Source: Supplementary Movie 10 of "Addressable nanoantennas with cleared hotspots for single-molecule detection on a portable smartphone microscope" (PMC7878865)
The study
The authors build nanoantennas, DNA origami structures carrying two 100 nm silver nanoparticles with a free gap ("hotspot") between them, meant to brighten a dye held in the gap. They test them in a DNA assay, on a confocal microscope and on a portable smartphone microscope.

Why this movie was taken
It is one of three smartphone recordings of the assay after incubation in human blood serum. No cells are filmed. Nanoantennas fixed sparsely on a coverslip each carry three capture strands. They were incubated in heat-inactivated serum spiked with a 34-nt target DNA (from OXA-48, a Klebsiella pneumoniae antibiotic-resistance gene) and an imager strand carrying the red dye Alexa Fluor 647, then washed. The sandwich is capture strand, target, imager. Single greyscale panel: brightness is light passing the red emission filter. The sample is lit by a 638 nm laser, in a buffer that protects the dye and removes oxygen. Lens NA 0.25, resolution about 1.2 µm; no scale bar or clock. Frame interval for this movie is not stated (80 ms for a related sample); many frames are repeats.

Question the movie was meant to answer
What signal does the assay give on the smartphone camera after serum incubation, and how does each spot's brightness behave under illumination?

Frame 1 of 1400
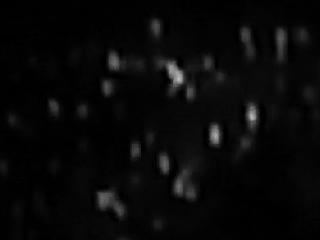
Each spot probably marks a DNA origami nanoantenna whose hotspot holds at least one completed sandwich: a capture strand in the gap pairs with part of the 34-nt OXA-48 target, and the target's free stretch pairs with the Alexa Fluor 647 imager. The two silver particles concentrate the 638 nm light in the gap and speed the dye's emission, which is how so few molecules could register through a 0.25 NA lens on a phone camera. With three capture strands, an antenna can hold up to three imagers, although later work says over 70% of antennas of this earlier design captured only one target (PMC12510279). Serum tests the chemistry, since its proteins can foul the surface and residual nucleases could cut the DNA.

At the start, some two dozen spots stand out from a dark field, so dye-labelled complexes appear to have survived serum and washing, with little free imager left. Their brightness varies widely, as expected if antennas differ in dye number, gap geometry and dye orientation, or carry only one silver particle. The merged patches are probably neighbouring antennas closer than the 1.2 µm resolution, or aggregates; spot shape reflects the optics.

One frame cannot exclude nonspecifically stuck imager or silver luminescence. Continued illumination helps: a few dyes should blink and bleach in discrete steps, whereas metal or debris should more often stay steady, though light from metal itself can also flicker, as shown for nanometre gold gaps (PMC8139969).

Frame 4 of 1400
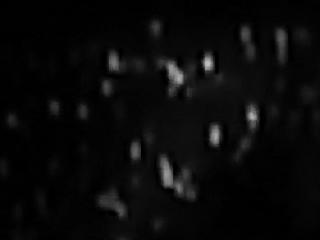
The Alexa Fluor 647 dyes are switching between bright and dark states, each antenna on its own schedule. Over three frames, one antenna near the central cluster goes from faint to among the brightest. A solitary spot in the lower half becomes elongated, probably because a dye on an adjacent, unresolved antenna switched on beside it. Meanwhile the merged patch at lower left and a spot just below the central cluster dim, while several others barely change. A drift in laser power or focus would not push neighbours in opposite directions.

The rises are probably dyes returning from a long-lived dark state, which this carbocyanine is known to enter and which can last longer without oxygen. New imager binding is less likely after washing. Dimming could be a dark state or bleaching; only later recovery would tell.

Silver luminescence or inert debris now poorly explains the changing spots, but nonspecifically stuck imager would blink too, so target capture remains unproven here.

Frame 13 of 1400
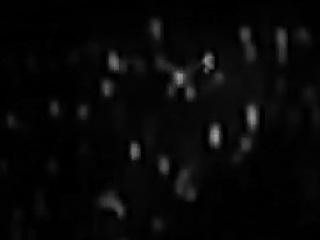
The dyes keep switching, and some dark antennas have now lit again, so part of the earlier dimming was a reversible dark state rather than bleaching. The spot just below the central cluster, which had faded, is brighter again. An isolated antenna on the left nearly vanishes and then returns in the same place, as expected for an imager that stays bound while its dye blinks. The bright antenna beside the central cluster also drops sharply and only partly recovers.

Other antennas lose light abruptly late in the interval. The elongated lower spot loses its lower end and becomes rounder and dimmer, supporting the idea of two unresolved emitters. The central patch likewise loses one lobe while its neighbour stays lit, and a small spot in the lower group goes out. These could be dark states or bleaching; their later fate will tell.

The solitary antenna right of centre stays bright, perhaps because several imagers average out their blinking, though a steady non-dye source remains possible.

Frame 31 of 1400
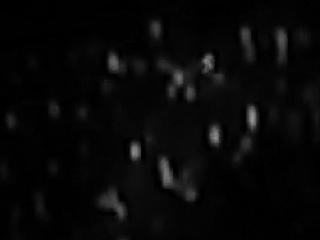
The imagers are switching in discrete steps, and the solitary antenna right of centre, so far the steadiest, now joins in. It drops abruptly by about a fifth and holds there, as expected if one of several dyes bleached or entered a dark state while the others kept emitting. This weakens the earlier alternative of a steady non-dye source. The brightest antenna of the central cluster also steps down, losing over a third of its light, and stays partly lit.

Late in the interval, the lower spot first dims, then abruptly becomes elongated again as its lower end lights. That end probably marks the unresolved neighbour that went out earlier, so its loss was a reversible dark state. Meanwhile the adjacent patch becomes narrower on the side facing that end, which could be a dye turning off or the phone's image processing. An antenna at upper left falls to about a third of its light in two steps, perhaps two dyes turning off in turn while another keeps emitting.

Losses outnumber recoveries here, which could be early bleaching, but the interval is too short to tell.

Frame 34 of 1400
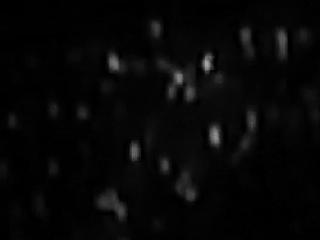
The bright antenna at the right loses more than half of its light within three frames but stays lit, as if one or more of several imagers turned off together while the rest kept emitting. Its neighbours do not follow: the antenna at upper right of the central cluster and a faint one at left brighten, and the antenna right of centre holds. Opposing changes again argue against a laser or focus shift. Whether this step is bleaching or a dark state only its later course can show.

Over the same interval the lower spot loses its lower end again, leaving a shorter, dimmer emitter. That end has now gone off, on and off, as one or a few blinking dyes would.

The patch beside the lower spot regains the side facing it just as that end goes dark. Dyes resolvable at this magnification are too far apart to exchange energy, so this opposition is either coincidence or the phone's sharpening or compression, which leaves dark rims around bright spots. It is therefore weak evidence that a dye in the patch recovered.

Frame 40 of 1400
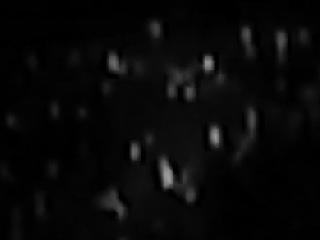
The imager dyes keep switching independently, and the brightest antenna of the central cluster now goes nearly dark. It had already stepped down, so this probably marks its last strongly emitting imagers turning off; the loss is abrupt and persists through the interval, while the two antennas below it stay lit. Bleaching and a long dark state both fit.

Just afterwards, the lower spot's neighbouring emitter lights for a third time, making the spot long and among the brightest. Such repeated recovery in one place suggests a bound imager cycling through a reversible dark state. A faint antenna above it also lights and persists, while one on the left dims.

The patch beside the lower spot again thins on the side facing it as the spot brightens, while its upper tip keeps or gains light. With this repeat, phone sharpening or compression around a bright spot explains the change better than a dye switching in step with its neighbour.

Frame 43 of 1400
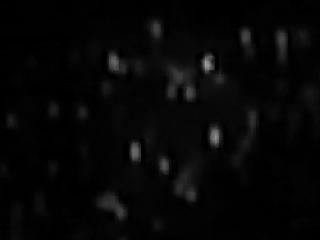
The imager at the lower spot's hidden neighbour has switched off again, within three frames, leaving the upper emitter alone as a short, dimmer spot. This end has now lit and gone dark three times in one place, which fits one or a few Alexa Fluor 647 dyes cycling through a dark state while the DNA sandwich holds them. Imagers leaving and rebinding would be unlikely after washing. Whether this last loss is bleaching is open.

The faint antenna above it, which had just lit, also fades to about half, so that brighter emission was brief. A weak antenna on the left brightens while the two brightest isolated antennas stay lit, so the laser and focus are probably steady.

The adjacent patch fills out again on the side facing the spot exactly as the spot dims. The repeated pairing makes coincidence unlikely: the phone's sharpening or compression probably suppresses light beside a bright spot, so I would not count these returns as dye recovery.

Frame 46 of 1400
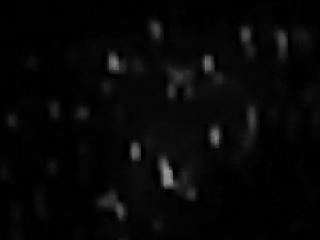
The imager at the lower spot's hidden neighbour has switched back on, so its last loss was a dark state and not bleaching. Within three frames the spot is long again, and its lower end is now the brightest emitter in the field. This is its fourth lit period at the same place. That suggests one or a few Alexa Fluor 647 dyes still held on the antenna, with the silver hotspot probably making each return bright enough for the phone to register.

Over the same frames, the right-hand antenna of the pair below the central cluster loses about half of its light while its partner stays lit. No neighbour brightens beside it, so this is probably a real dye turning off while another keeps emitting. The bright antenna at the cluster's upper right also dims but stays lit, consistent with one of several imagers going dark.

The patch beside the lower spot thins once more on the side facing it, which further supports image processing over dye switching there.

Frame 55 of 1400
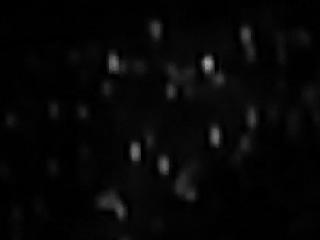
The imagers keep cycling through dark states, and two that had gone quiet are emitting again. The antenna at the central cluster's upper right, dimmed at the last note, regains its brightness within three frames and holds it, so that loss was reversible. The faint antenna above the lower spot, thought to have flickered out, also relights. It previously lit together with the lower spot's hidden neighbour and now lights without it, so image processing is a poor explanation.

Other dyes turn off. The hidden neighbour goes dark within three frames and stays dark, ending its fourth lit period. The elongated antenna at far upper right falls sharply and then fades almost to background, perhaps as successive imagers switch off. The right-hand member of the pair below the cluster briefly recovers, then nearly vanishes, so its earlier loss was not bleaching; this one may be. The solitary antenna right of centre stays bright, arguing against a laser or focus change.

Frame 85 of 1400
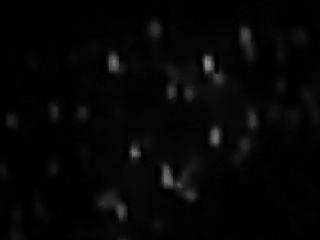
The imagers on the two antennas of the lower spot now switch separately, the clearest evidence yet that these are two emitters. The upper one, lit through all earlier notes, drops sharply to a faint remnant and then goes dark. While it is dark, the hidden neighbour relights alone, slightly below. That is its fifth lit period, after its longest observed dark stretch, so at least one imager there remains bound and unbleached. The upper loss could be bleaching or a dark state.

The right-hand antenna of the pair below the central cluster also returns, goes dark briefly and returns again, so the loss I thought might be bleaching was reversible. Late on, the antenna to the left of the lower spot becomes smaller and dimmer, perhaps losing one of several imagers. A faint antenna left of the central cluster vanishes.

The adjacent patch's upper lobe weakens as the hidden neighbour lights, again consistent with image processing. The antenna right of centre stays bright, so a general loss of illumination is unlikely.

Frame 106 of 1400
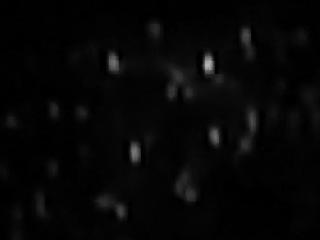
The imagers on the lower spot's hidden neighbour end their fifth lit period abruptly. The site brightens further, then falls to background within three frames and stays dark for the rest of the interval. A drop this complete suggests very few active dyes, perhaps one, although several turning off between sampled frames would look the same. With the upper emitter also still off, neither antenna of the pair is shining. This site has recovered too often to call it bleached yet.

The antenna to its left, which had shrunk and dimmed, regains full brightness within four frames and holds it, so that loss was a dark state. A faint antenna at lower left also lights late on. The antennas right of centre and at the cluster's upper right stay bright, so illumination is probably steady.

The adjacent patch's upper lobe fills out once the spot goes dark, but it was already partly visible while the spot was lit. It is therefore probably a real emitter, partly suppressed by image processing.

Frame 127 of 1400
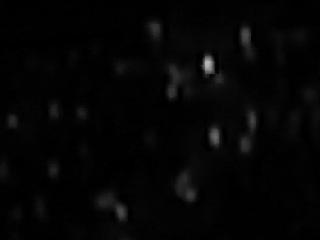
The imagers on two of the brightest antennas switch off, so bound dye keeps losing emission while the illumination seems steady: the antennas right of centre and at the cluster's upper right stay bright. The antenna left of the lower spot falls to a faint remnant, recovers almost fully, then goes completely dark. The first loss was a reversible dark state; the last could be another or bleaching. A fall to background means no active dye remains, and also argues that this antenna's light came from dye, with little from silver.

The bright antenna at upper left drops within three frames to a faint glow slightly to one side, perhaps a dim neighbour that its brightness had hidden. The right-hand antenna below the cluster fades once more.

The lower spot relights brightly near frame 112 and is dark again by 115. The flash sits at the hidden neighbour's place, slightly below the upper emitter, which stays dark. This is that neighbour's sixth lit period, so its last disappearance was again a dark state. The adjacent patch's upper lobe persists beside it, supporting a real emitter there.

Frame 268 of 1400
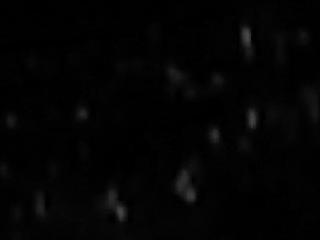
The imager dyes now lose emission faster than they recover it, and the two antennas I used as steadiness controls both give way. The one right of centre holds until about frame 175, then loses more than half of its light within three frames and stays low, as if one or more imagers went off while at least one kept emitting. By frame 268 the brightest antenna, at the central cluster's upper right, falls from full brightness to background in one step. Its faint neighbour persists and antennas toward the right stay lit, so the laser did not fail. Such a complete loss argues that its light came from dye, with little from silver or debris.

The top antenna nearly goes out, one at left goes out, and the lower member of the group left of the brightest antenna drops to a weak remnant, each abruptly and without recovery. Sustained losses suggest photobleaching, though long dark states remain possible.

One dye does the reverse. The weak antenna below the bright right-hand one has already halved when, near frame 217, it flares to the brightest emitter in the field and is weak again by 220. That is probably one strongly enhanced imager leaving its dark state briefly.

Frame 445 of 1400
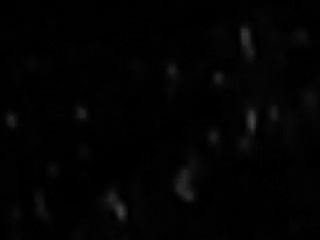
The brightest antenna proves not to have bleached when it went dark. The site at the central cluster's upper right relights near frame 286 at its former brightness, stays lit for about 25 frames, then drops to background by frame 313 and does not return in this interval. Loss, recovery and second loss are each a single step between the same two levels, as one imager in a strongly enhancing hotspot would switch. At least that imager survived the first loss, still bound; the second could be bleaching or a longer dark state.

The right-hand antenna below the central cluster also glows again from about 265 to 315 and goes out. The group left of the relit site shrinks to one compact emitter, the top antenna's remnant disappears near 420, and the lower patch's lower-right lobe declines to about half.

The upper bright right-hand antenna settles about a quarter lower soon after frame 400, so part of its light is probably dye. The remnant right of centre and the far-left antenna flicker from one moment to the next without a lasting change. The lower bright right-hand antenna keeps its level, so illumination persists. Without a target-free control, the blinking identifies dye but not specific capture.

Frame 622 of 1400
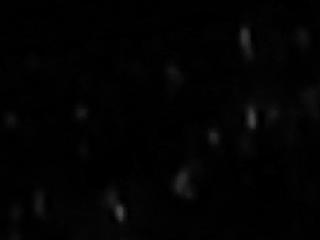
A few more sites go dark and stay dark, so the dye population is running down slowly. The compact antenna between the two bright right-hand ones and the central group holds its level on average until about frame 583, then falls to background within three frames and is still off at the end. That is how the last active dye on an antenna would end, though a long dark state fits as well. A faint lower-left antenna brightens around 500 to 520, weakens, and goes dark near 557.

The patch in the lower half also changes. Its lower-right lobe first regains the brightness it had lost, then drops from about frame 580 to roughly a third by the end, so at least some of that lobe's light switches and is probably dye.

The far-left antenna falls to about half near 560 and stays low. The remnant right of centre scatters around an unchanged average, which would fit blinking faster than this sampling but shows no lasting loss or recovery.

The two bright right-hand antennas hold their levels, so illumination continues. They probably combine several imagers with some steady light, which could be silver or debris.

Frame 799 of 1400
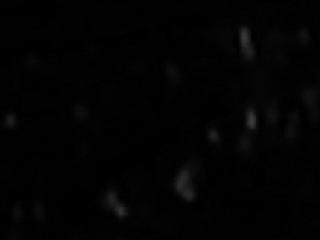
Few sites change for good, so the surviving emission has become nearly steady. The clearest dye event is at the far-left antenna: it stays at about half brightness until near frame 686, then jumps back within three frames and flickers around its earlier level. Its long dim period was therefore a reversible dark state, lasting well over a hundred frames in all, and a working imager remains bound.

The elongated lower-left antenna is the clearest loss, sinking from about 650 to 700 to a faint remnant, which could be several dyes turning off in turn.

The two bright right-hand antennas, the lower-left pair and the main body of the lower-half patch keep their average brightness. Their flicker is uncorrelated between sites, so it is no sign of a failing laser. Much of it could be camera and video noise, and such level output could come from a steady silver or debris contribution as easily as from many dyes. The patch's lower-right lobe stays at about a third of its former level and brightens slightly before the end. The remnant right of centre fluctuates more than equally dim parts of the patch, so fast blinking is likely there.

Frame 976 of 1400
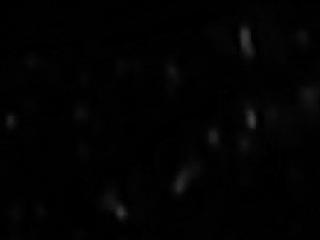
The broad patch in the lower half loses one discrete part. Its lower-right lobe, already much weakened, brightens slightly and then falls to background within three frames near frame 806. It stays dark throughout, leaving a narrower streak with a faint upper tail. The lobe was probably a separate antenna whose last active imager bleached or entered a long dark state. Its complete loss also argues that little of the lobe's light was steady silver or debris emission. The remaining streak, which does not change, could still be either.

A dye elsewhere does the opposite. The faint antenna at upper left, beside the bright one lost early and dark for some 500 frames, begins to glow again near frame 955 and stays weakly lit. A recovery after so long fits a very long dark state; in thiol buffer such states of this dye can last minutes (PMC9884076), although the buffer here may differ. Late binding of leftover imager is possible.

The far-left antenna and the remnant right of centre flicker rapidly around steady averages. The two bright right-hand antennas hold, so falling illumination does not explain the loss.

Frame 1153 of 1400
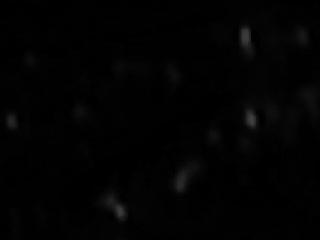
No lit antenna goes dark for good over this interval, and most sites keep the same average brightness, so bleaching is now very slow or the remaining light is partly not dye. The far-left antenna still flickers strongly from one moment to the next, between nearly dark and bright, which is probably dye blinking too fast to follow at this sampling. The faint upper-left antenna that had recently relit stays weakly on, so its recovery was not a brief flash.

Two sites show changes that last more than a moment. In the lower-left pair, the lower member dims by about a quarter around frames 1050 to 1080 and then partly recovers, while the upper one holds. The lower end of the upper bright right-hand antenna becomes about a quarter fainter from about frame 1050, perhaps as an imager there turns off; its main body is unchanged.

The lower bright right-hand antenna dips for single moments but returns each time. With the lower-half streak, these level emitters remain the likeliest places for a steady silver or debris contribution, and they rule out failing illumination.

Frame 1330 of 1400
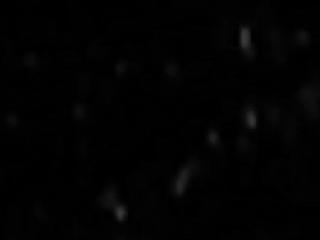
The surviving emitters barely change on average, and no antenna is lost, so bleaching remains very slow or absent among the sites still lit. The clearest single event is at the faint upper-left antenna that relit earlier: near frame 1240 it flares to about twice its level for one moment and subsides, as a briefly active imager might.

The far-left antenna swings between faint and bright within a few frames, many times over, and shows no sustained decline. The remnant right of centre also flickers about an unchanged level. Both fluctuate more than equally dim parts of the lower-half streak, so rapid dye blinking probably adds to camera and compression noise. These swings carry no memory from one sampled moment to the next, so single bright or dim moments should not be read as separate losses and recoveries.

The lower-left pair, the streak and both bright right-hand antennas hold their levels, and the upper one's lower end stays dimmed. Illumination therefore continues, though persistence alone cannot separate several enhanced imagers from a steady silver or debris contribution.

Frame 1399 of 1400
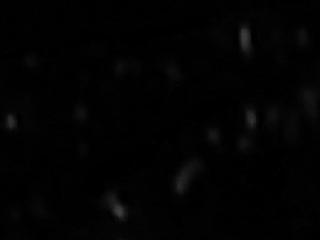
The recording ends with the same emitters lit and no further loss. The far-left antenna still flickers rapidly between faint and bright and happens to finish bright, so at least one imager there is probably bound and working. The remnant right of centre and the weak emitter below the lower bright right-hand antenna scatter around unchanged averages. The lower-left pair, the lower-half streak and both bright right-hand antennas stay level; the small rises and dips here are no larger than their usual flicker and say nothing new about dye.

Overall, the spots present at the start now give roughly a fifth of their first light. Most of that fall came early and largely in abrupt steps, probably mainly from bleaching. What remains has hardly changed over the second half, and only a few sites show clear switching. The early steps and same-place recoveries show that dye signal survives serum and registers on the phone. The steady remainder could be long-lived dye, silver or serum residue, and without a target-free control the recording does not prove specific OXA-48 capture.

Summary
In this assay, a capture strand in the silver-particle hotspot holds the OXA-48 target, which holds the Alexa Fluor 647 imager. The hotspot strengthens excitation and emission enough for a phone to register a few dyes. At frame 1, some two dozen spots stand out after serum and washing. By frames 4–13 they brighten and dim independently, often abruptly, and return in the same places, as expected for bound dyes entering and leaving dark states. The lower spot's hidden neighbour lights six separate times by 112. Lasting losses come in steps: the bright right-hand antenna loses over half its light by 34, the central cluster's brightest goes nearly dark by 40, two bright antennas go out near 124–127, and the right-of-centre antenna falls by more than half near 178. The cluster's upper-right antenna goes dark by 268, relights at full brightness from about 286 to 310, then never returns. The starting spots' light falls to about 40% by 250–300 and 24% by 600, then stays near 22% to 1399. Late on, most emitters flicker around steady averages. Frame numbers cannot be converted to seconds because the interval is not stated.

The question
The movie answers this partly. After serum incubation, the phone detects sparse, separate spots on a dark field (frame 1). Early on, many switch independently in abrupt steps with same-site recoveries (4–127), so dye explains most of the changing light. Several fall fully to background, leaving little silver or debris light there. Of about 29 starting spots, roughly 19 keep over 30% of their signal near 200 and 12 at the end. The two bright right-hand spots lost steps of light (by 34; soon after 400) and then stayed level, so they probably carry dye on top of steadier light; the lower-half streak may be similar. Steps suggest few dyes per antenna, but sampling, repeated frames and video processing prevent counting them. Without a target-free control, specific OXA-48 capture is not shown.

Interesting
First, the light falls quickly, then levels off at about a fifth. The other serum recording examined also levels near a fifth, whereas two buffer recordings end near 5 and 10%, and dye placed directly in the hotspot ends near 3%. Serum may leave a steady glow, or survivors may sit in hotspots that protect the dye; laser power, spot density and frame timing may also differ. The plateau is certain, the serum link only suggestive. Serum without imager, filmed under identical settings, would test it.

Second, the upper-right antenna switches off, on and off between the same two levels (268–313), and a faint upper-left one relights near 955 after some 500 dark frames. A single imager with a long dark state fits the first; residual imager binding is possible for both. Continuous raw recording with covalently fixed imagers would separate these. Confidence is moderate.

Third, the patch beside the lower spot thins on the side facing that spot whenever it brightens (31–112), while its far lobe does not follow. Phone sharpening or compression is probably suppressing light next to bright spots, which would bias brightness measurements. I am moderately sure; simultaneous raw and processed recording would test it.

